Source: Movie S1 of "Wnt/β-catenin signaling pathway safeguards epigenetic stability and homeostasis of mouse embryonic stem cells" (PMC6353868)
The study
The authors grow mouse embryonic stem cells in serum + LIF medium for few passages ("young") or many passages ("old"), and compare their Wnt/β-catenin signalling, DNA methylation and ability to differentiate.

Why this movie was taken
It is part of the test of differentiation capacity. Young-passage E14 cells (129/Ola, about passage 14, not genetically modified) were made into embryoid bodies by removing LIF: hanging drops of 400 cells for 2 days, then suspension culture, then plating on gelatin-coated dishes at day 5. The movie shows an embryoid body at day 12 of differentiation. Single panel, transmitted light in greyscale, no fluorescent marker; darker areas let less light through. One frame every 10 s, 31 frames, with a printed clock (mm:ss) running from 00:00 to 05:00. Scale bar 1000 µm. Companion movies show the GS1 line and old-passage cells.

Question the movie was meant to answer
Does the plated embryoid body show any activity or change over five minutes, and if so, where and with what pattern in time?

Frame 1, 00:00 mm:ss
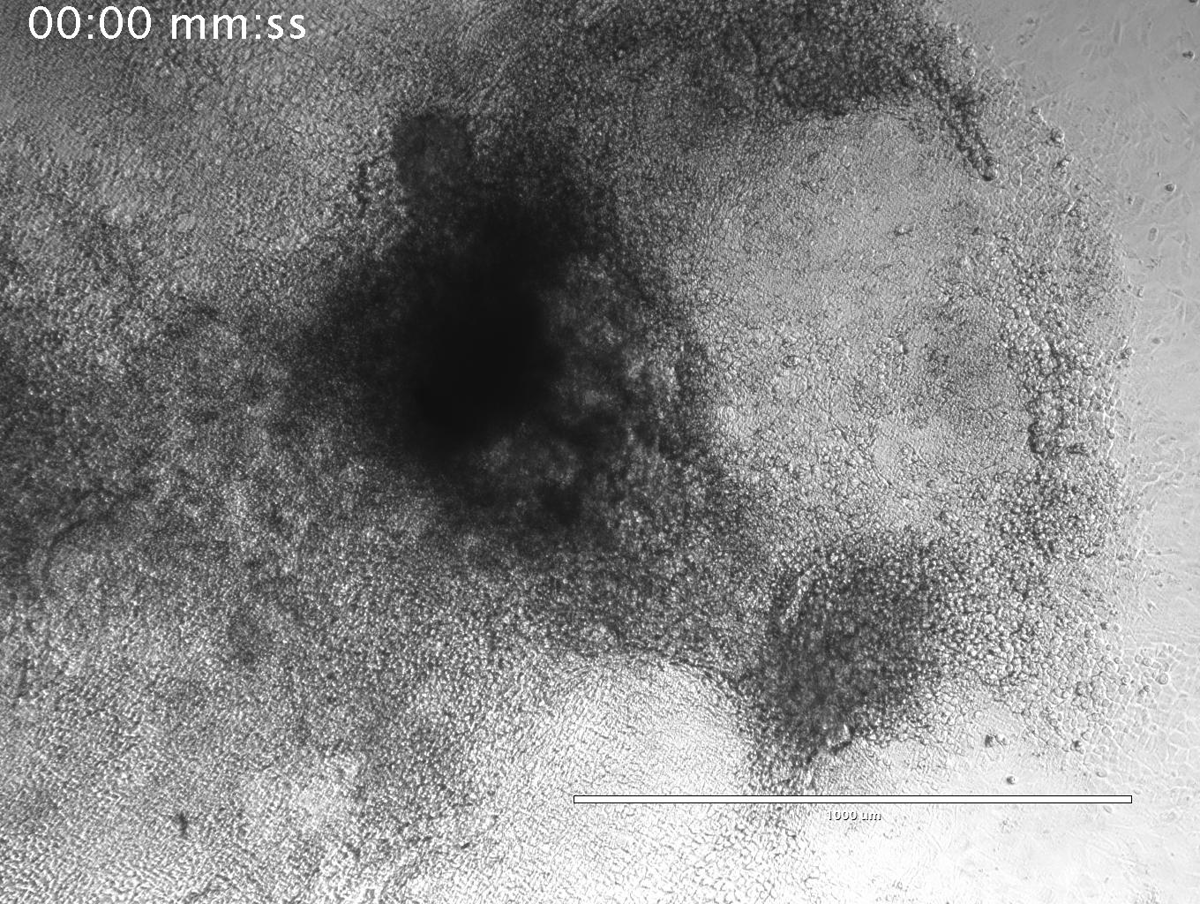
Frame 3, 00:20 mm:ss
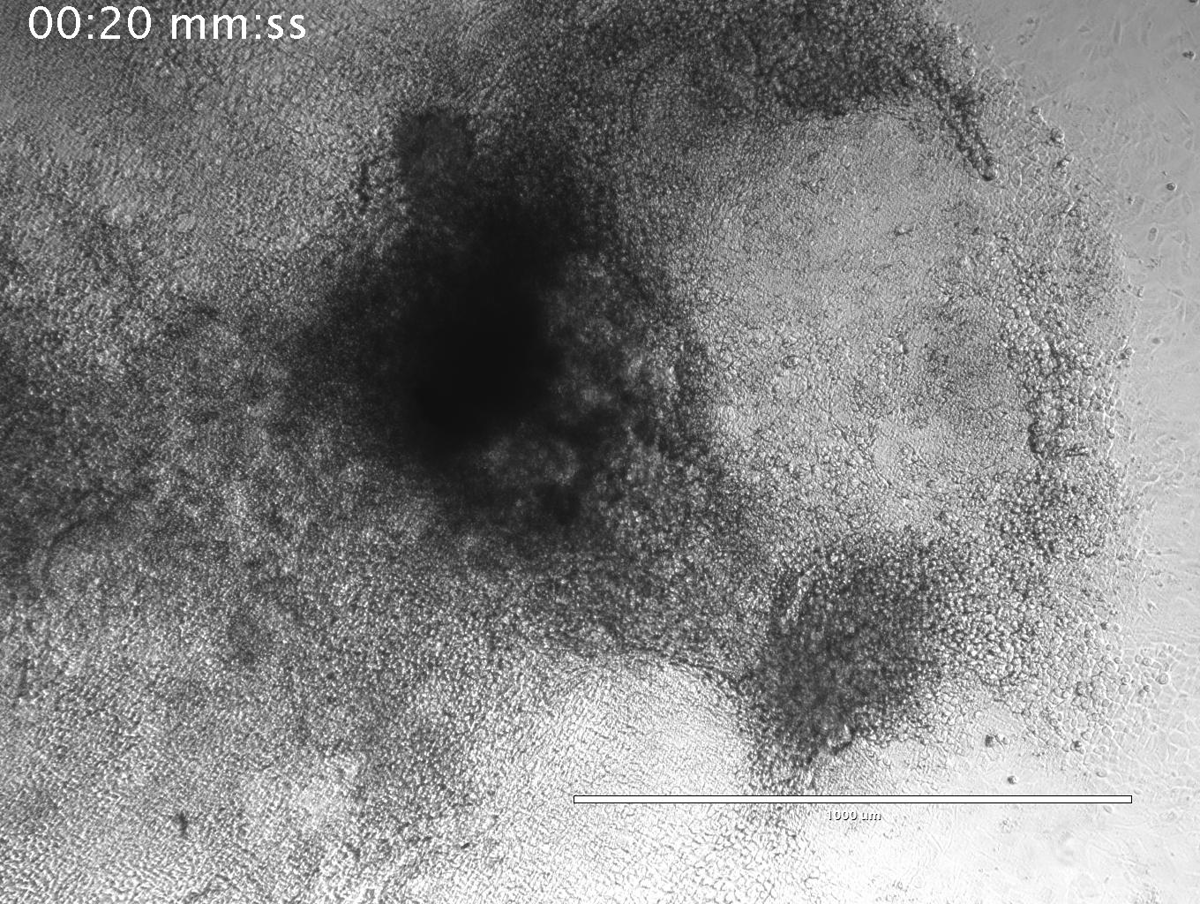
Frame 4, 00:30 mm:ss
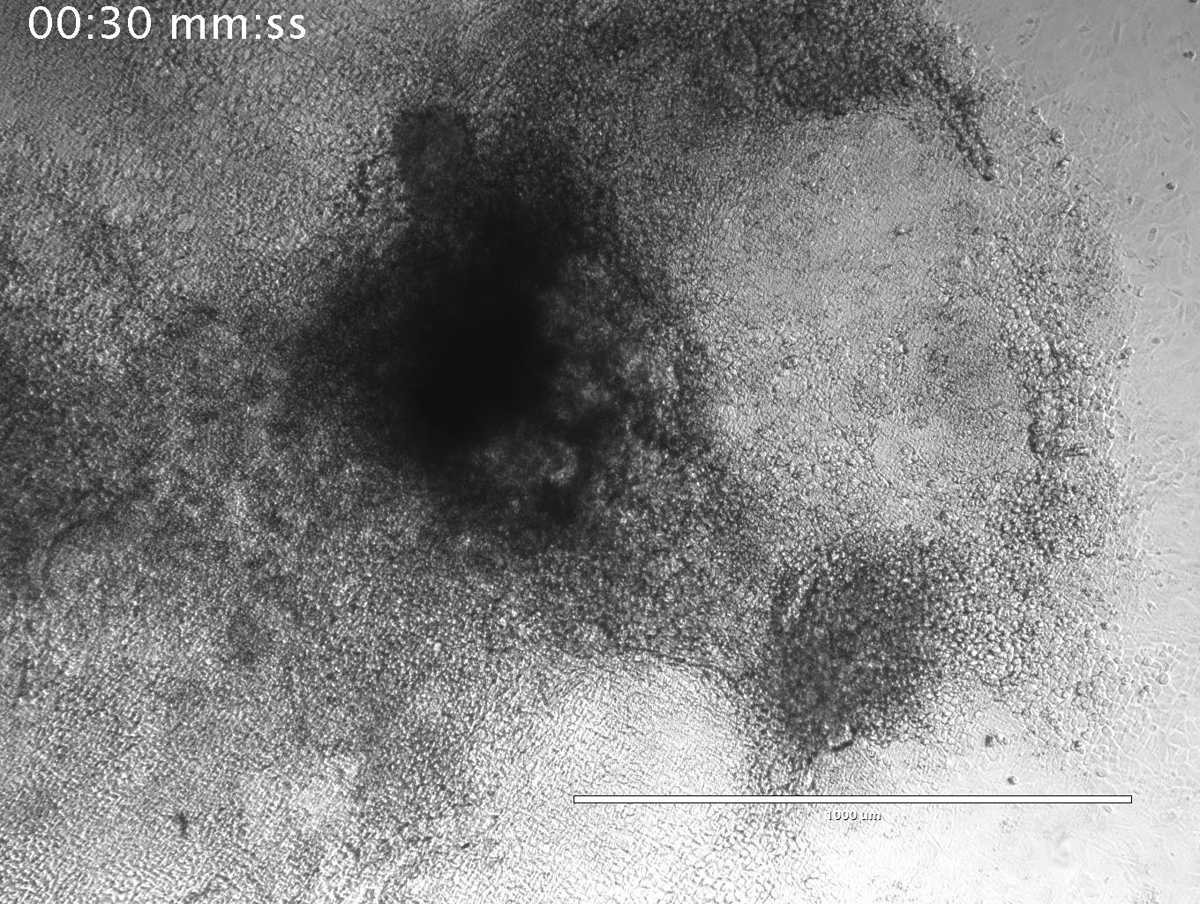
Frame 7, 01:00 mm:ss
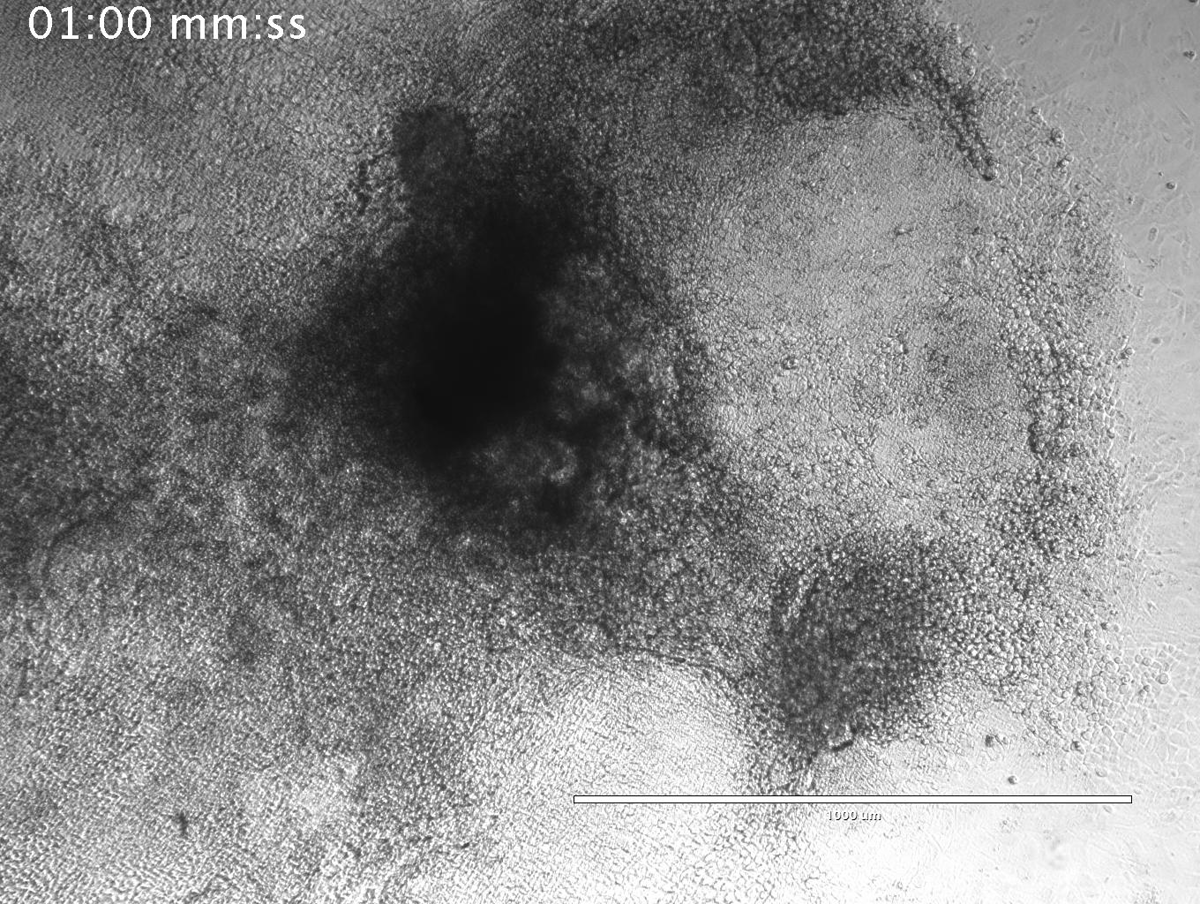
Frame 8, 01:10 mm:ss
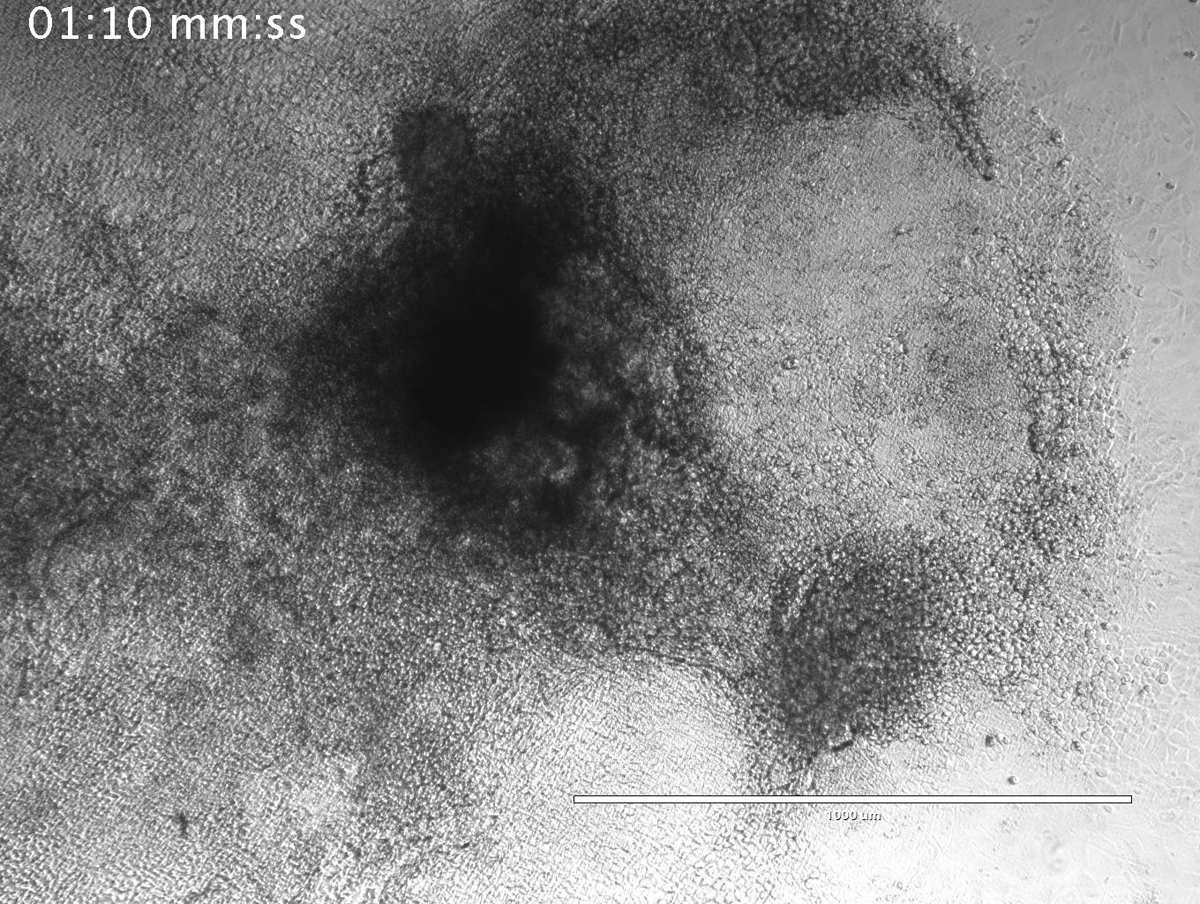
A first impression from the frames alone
Mound and band samples fall on one curve: the mound is almost fully drawn in while the band has barely moved. Measured in the frames (approximate band/mound displacement from rest, µm): 2/3 at 01:30, 02:20 and 03:10; 2/3-5 at 04:10; 6/4-5 at 02:00; 9/5 at 02:30; 10/5 at 01:20; 13/5 at 02:40, 03:20 and 03:40. The mound reaches its limit early and stays there while the band travels from about 6 to 13 µm. No sample shows the band strongly displaced with the mound at rest. Passive pulling of the mound by the bridge would give that last fact, but simple elastic towing would make the two roughly proportional, not saturating. Inference: mound and bridge are probably one coupled contractile system in which the mound shortens earlier or relaxes later, or the mound is held by a tether that stiffens at about 5 µm. This weakens the idea of a mound group with its own independent pacemaker. Because beats are undersampled, the scattered samples may work as a stroboscope, so the shape of one beat can be partly rebuilt by sorting frames by shape rather than by time.

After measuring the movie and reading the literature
Two joined beating patches are out of step
In one cluster of beating tissue grown from mouse stem cells, a side mound was contracted in all nine snapshots in which the neighbouring band was contracted, but in seven others it was tightened almost alone, so the two patches are linked yet out of step; which one leads in time was not recorded.

This plated embryoid body beats, and at one frame per 10 s each image is a chance snapshot of a beat. Time order and beat rate cannot be measured from it, and an attempt to recover phase from the clock failed.

The first reader saw that a side mound is drawn in when the adjoining band has hardly moved. Tracking confirms it: mound against band displacement is a saturating curve (residual 0.15 µm, against 0.63 µm for proportional towing). Amplitudes are up to 30% smaller than the reader's, and the mound is at about 60% of its displacement in the weak frames, not nearly all.

Displacement mixes shortening with being pulled, so I measured local area shortening. In 7 of 31 frames the mound shortens by 1.1-2.8% while the bridge is below 10% of its maximum. This held for all 16 region choices tested in two of these frames. The mound therefore contracts actively; towing or a stiffening tether alone does not explain it. At peak bridge contraction the mound is somewhat less shortened, from stretch or from timing; the two are not separated.

The points do not fall on one curve. In frame 2 the bridge is at 88% and the mound at a median 39% (range 22-68% by region choice), the lowest of the bridge-contracted frames tested in 16 of 16 choices. This is a second branch, but only one frame carries it clearly. If shortening is fast and relaxation slow, as usual in cardiac muscle, the mound starts slightly later and lets go much later. That favours the reader's 'relaxes later' over 'shortens earlier', at about 65%; the reverse order is not excluded.

Mound and bridge are linked: 9 of 9 bridge-contracted frames have a contracted mound (P = 0.0006). Three other patches are not locked to them. Who paces whom is unknown.

In the one other beating movie, from the GS1 line, 5 frames show one part of the band tight while the other is nearly relaxed, and one frame shows the reverse. The two old-passage movies show no such strain.

The paper reports only that such bodies beat. Regions of different timing and action-potential duration are known in mouse embryoid-body heart organoids (PMC7471119) and human clusters (PMC4700458), and staggered relaxation in cardiomyocyte sheets (PMC7511828). This is a measured instance of known behaviour. Fast video with voltage or calcium imaging would settle the order.

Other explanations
1. Time reversed, mound shortens first, bridge later (the reader's 'shortens earlier'). Same states would be seen. Needs a slow rise and an abrupt relaxation. Cannot be excluded. ~25%.
2. Isolated mound beats, the bridge sometimes failing to follow (conduction block). For: 7 mound-only frames. Against: frames 13, 3, 9 and 16 join the states continuously, but they come from different beats. Untested. ~10%, overlapping with 1.
3. Passive towing alone. Against: internal mound shortening with the bridge nearly relaxed. Stretch by the bridge at peak is likely as an addition (Spearman -0.80, n = 9). As the only cause ~3%.
4. Tether stiffening at ~5 µm. Predicts no strain focus in the mound in weak frames; one is seen. ~3%.
5. Separate, uncoupled mound pacemaker. Against: 9 of 9, P = 0.0006. Other patches are not locked: upper-left moves 2.7-2.8 µm in frames 15 and 20 but 0.3-0.5 µm in 10 and 26 at similar mound/bridge state; upper-right in 12 and 27; lower-left in 27 and 28. This does not rule out a mound pacemaker that drives the bridge 1:1. ~4%.
6. Artefact (drift, focus, window, ROI): rejected.

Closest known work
Nearest: PMC7471119 (opened by keyword passages). Mouse ES-cell heart organoids grown from embryoid bodies; voltage mapping in 13 of 22 shows an atrium-like region firing first with short action potential and a ventricle-like region firing later with longer one. Same as the order inferred here; differs in being electrical, fast, and in FGF4/laminin-entactin organoids.
PMC4700458 (opened by passages): 14 of 32 human ES-cell cardiac clusters hold adjoining regions with different action potentials (two-group analysis). Same kind of patchwork; electrical, human.
PMC7511828 (opened by passages): in human iPS cardiomyocyte sheets contraction starts at several sites, relaxation begins centrally and spreads, with possible passive stretch. Same staggered relaxation; monolayer, high speed.
PMC6895104 (opened by passages): image correlation maps linked and less dependent contraction origins and their timing. Same measuring idea.
PMC6340645 (abstract only): image-based phase ordering in cardiac ultrasound.
Left as new: only the strain measurement of this pair of patches in a plain serum embryoid body, one case, with a similar pattern in a second line.

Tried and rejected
Alias-frequency fit for true phase order: not significant. Nearest-neighbour permutation for a tight single curve: p = 0.24, so tightness proves nothing. Proportional, affine and power-law displacement models fit worse. Displacement alone dropped in favour of local strain because it mixes shortening with towing. Drift, focus, window, reference and ROI placement rejected as causes. First S2 pass with one reference was dominated by stage drift and redone from frame 14 with local and then alternative references. The strong wording 'mound barely shortened in frame 2' was withdrawn after the ROI test (median 39%, range 22-68%).

